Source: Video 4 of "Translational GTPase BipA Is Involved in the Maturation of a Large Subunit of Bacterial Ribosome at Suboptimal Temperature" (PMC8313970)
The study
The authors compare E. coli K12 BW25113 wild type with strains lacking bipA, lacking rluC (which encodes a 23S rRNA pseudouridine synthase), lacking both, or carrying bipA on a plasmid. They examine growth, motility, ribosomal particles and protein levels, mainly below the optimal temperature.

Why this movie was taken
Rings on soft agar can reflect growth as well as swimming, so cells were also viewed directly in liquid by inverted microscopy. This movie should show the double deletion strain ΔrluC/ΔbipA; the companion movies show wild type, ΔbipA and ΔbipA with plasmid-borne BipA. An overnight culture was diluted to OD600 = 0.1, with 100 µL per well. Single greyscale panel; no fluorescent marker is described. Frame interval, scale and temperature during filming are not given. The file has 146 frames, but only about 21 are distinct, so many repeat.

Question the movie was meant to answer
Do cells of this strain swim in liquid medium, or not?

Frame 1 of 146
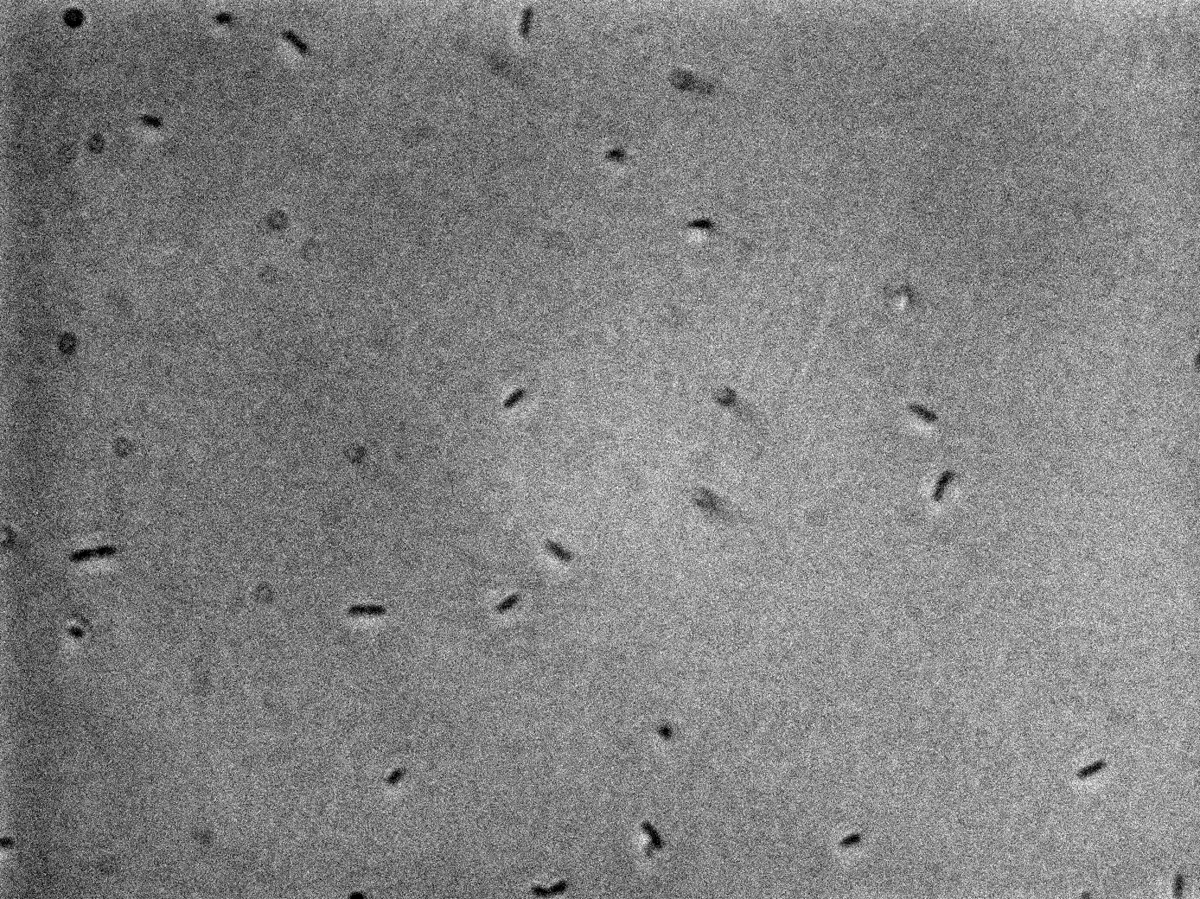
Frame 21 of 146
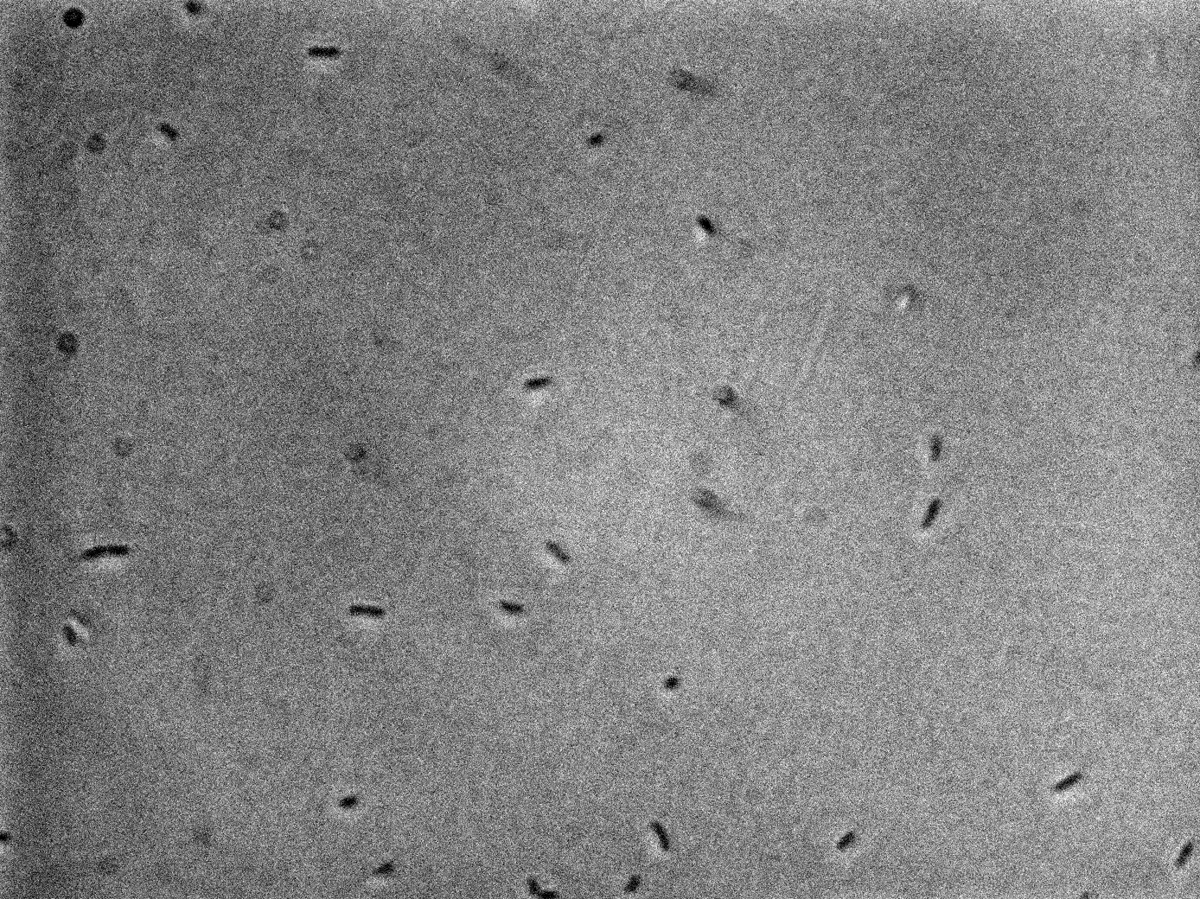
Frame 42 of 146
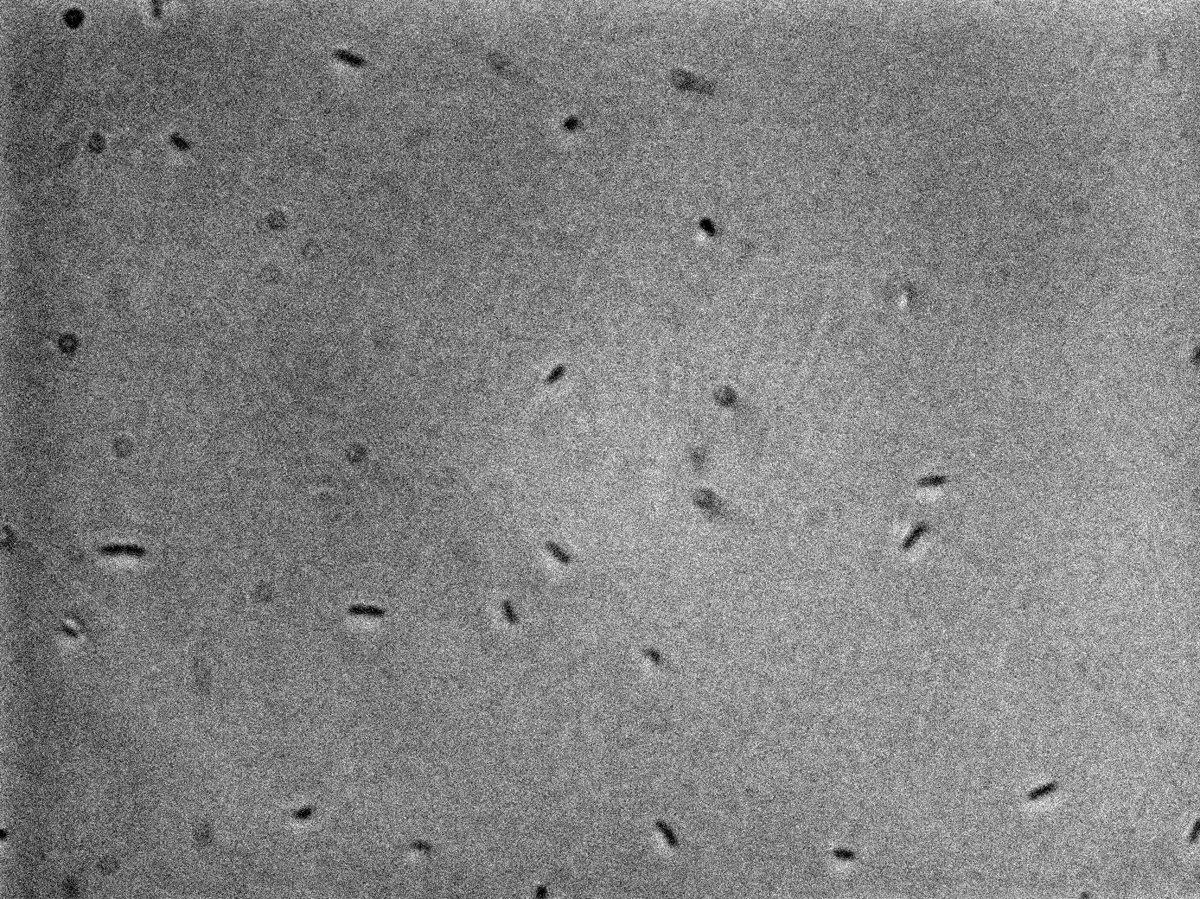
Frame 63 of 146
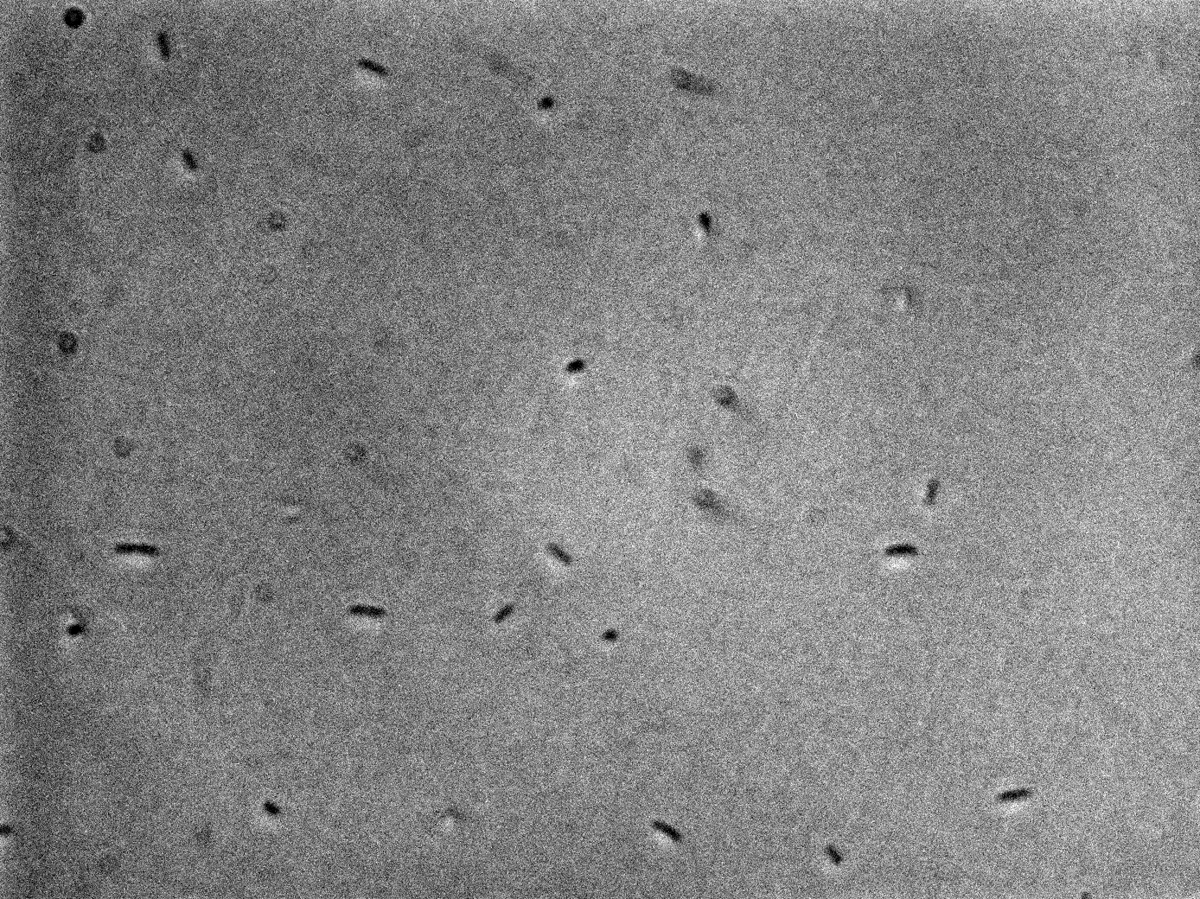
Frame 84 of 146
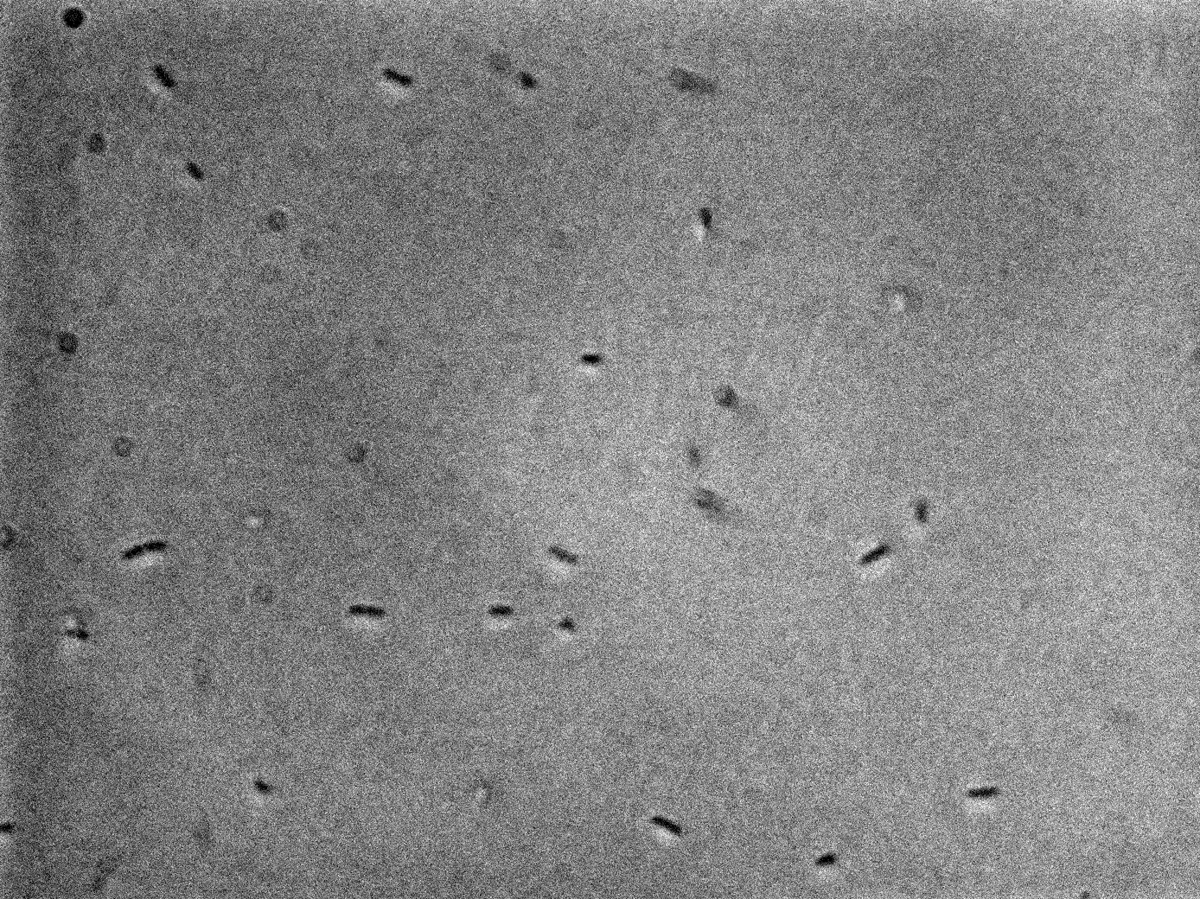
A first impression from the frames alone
Two swimmers tilt alternately in successive images, advancing about half a body length per tilt cycle. Seen: the central rod is steep, flatter, steep, flatter in almost every successive distinct image from frame 1 to about 56, loses that phase around 63-92 when it looks end-on, then roughly resumes. The lower right-hand rod tilts to opposite sides of its leftward course in about eight successive images. The two stuck rods do not alternate, so an image-timing artefact is unlikely. The earlier notes called this wobble but did not use its regularity. Inference: if the two-image cycle is the real body counter-rotation, the lower right-hand rod advances roughly 0.5-0.6 body length per roll, near 1 µm for an ordinary cell. Established knowledge: healthy E. coli swimming at a few tens of µm/s with body roll of a few tens of Hz also advance about 1 µm per roll. This ratio needs no scale or time stamp, and would suggest near-normal propulsion in this strain. Aliasing is the main caveat: several rolls per image would make the true advance per roll smaller.

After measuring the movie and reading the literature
Swimming bacteria rock, but not provably in rhythm
Swimming bacteria in this film swing by tens of degrees between images, as rolling cell bodies do, but the images are too few and too far apart to prove a two-image rhythm or to say whether propulsion is normal.

A swimming E. coli cell turns its flagellar bundle one way and its body the other; a tilted body then wobbles as it rolls (described in PMC6126814). The question is whether the rocking in this film is a regular two-image cycle, and whether it shows normal propulsion.

First, what went against the claim. For both named rods the longest run of flips (8 and 7) is matched by shuffled angles with p = 0.12 and 0.24, and 5 of 49 stuck cells also reach 7 or more flips by small noise. One of 8 swimmers here passes a periodicity test whose false-positive rate is 12-14%. No time stamp or scale exists, so roll rate and speed cannot be tested.

What is seen is large, changing tilt. The central rod flips 7 of 7 times up to frame 56 and then foreshortens; the lower right-hand rod flips 6 of 6 times late in the film. Swimmers here vary by a median 18 degrees against 5 in stuck cells. The rods advance 0.62-0.65 body length over two images. The lower rod also has a significant negative lag-1 correlation (p = 0.006); the central rod does not (p = 0.42).

Pooling the four films, 9 of 33 swimmers are periodic, against 0 of 49 or 4 of 49 stuck cells depending on detrending; with the strongest detrending the contrast fades (13 of 33 and 10 of 49, p = 0.08). The periodic cells are 3 of 10 in wild type, 5 of 8 in the complemented strain, 0 of 7 in delta-bipA and 1 of 8 here, and this film does not differ from the rest (p = 0.39). So wobble is not special to the double mutant.

Aliasing is likely but not shown. In the nine cells a folded line at 15.5 px per roll beats an unfolded one (0.046 and 0.115), but leave-one-out hardly beats a constant frequency (0.065 and 0.073), and wider sets fail.

The inference of near-normal propulsion fails for a separate reason. Speed and body rotation are proportional, with a ratio set by geometry (PMC6126814), so a weak motor would give the same ratio. Advance per body rotation is already a published measure there, at 100-200 frames per second.

The source paper uses the films only to say that all four strains swim. Figure 2, Figures 1 and 4 and the whole data sheet add nothing on wobble. My tracks agree that cells swim: 7-10 elongated swimmers per film. I judge this as ordinary swimming mechanics, over-read from 21 images.

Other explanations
1. Irregular wobble or reorientation, sampled without a fixed phase: for, flip runs of both named rods are not rare in shuffled data (p = 0.12, 0.24); against, whole-track lag-1 correlation of track 19 (p = 0.006) and the very regular WT 29. About 30% for the named rods. 
2. Literal unaliased two-image roll: fits the named rods; unfolded scaling fits the nine periodic cells poorly (0.115). About 25%. 
3. Several rolls per image: not excluded without a time stamp; fits at 5-6 px per roll are worse (0.11-0.12). About 15%. 
4. Measurement or frame-timing artefact: stuck cells flip sign as long (5 of 49 with at least 7 flips) but with much smaller swings (median SD 5 against 18 deg here); images are evenly held. Below 5% for the tilting itself. 
5. Strain-specific effect: not supported (1 of 8 against 8 of 25, p = 0.39); below 5%. 
Rivals 1-3 overlap with the best explanation, as all allow body roll.

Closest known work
Nearest: PMC6126814 (opened), Salmonella hook-length mutants. Same: body wobbling, body angular velocity, and advance per body rotation v/Omega as a read-out of propulsion. Differs: calibrated 100-200 fps, about 10^4 cells. 
PMC7522084 (opened): E. coli at 400 fps; 0.156 um per filament revolution in W3110; wobbling with deficient bundles. Filament, not body, rotation. 
PMC8313970 (source, opened): swim or no-swim only. 
What is left as new: only the attempt to read the ratio from an uncalibrated slow film of this strain, which did not hold up. About 1 um per body roll is established knowledge, not checked in an opened paper.

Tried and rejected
Strict alternation by flip-run shuffle: p = 0.12, 0.24, 0.13, not significant. 
Folded-speed model outside the nine cells: predicted against seen, track 19 0.44/0.425, track 28 0.335/0.36, track 16 early 0.44/0.495, but WT 11 0.35/0.285, WT 13 0.30/0.40, complemented 13 0.12/0.415. 
Arc-length periodogram, 33 swimmers: 13.1 px peak 0.205 against threshold 0.162, but a drift peak at 50.8 px is larger (0.208) and the mean-speed permutation is not significant (p = 0.073). 
Lateral wiggle against tilt: correlations -0.49 to 0.73, no consistent sign. 
Brownian clock: too scattered, scale unknown. 
Advance per image: 8.1 (this film), 9.5 (WT), 10.4 (delta-bipA), 9.6 px (complemented); n = 8, 10, 7, 8; SD 2.3-3.5; no clear difference. 
First run of the added tests returned no output and was rerun as a check.

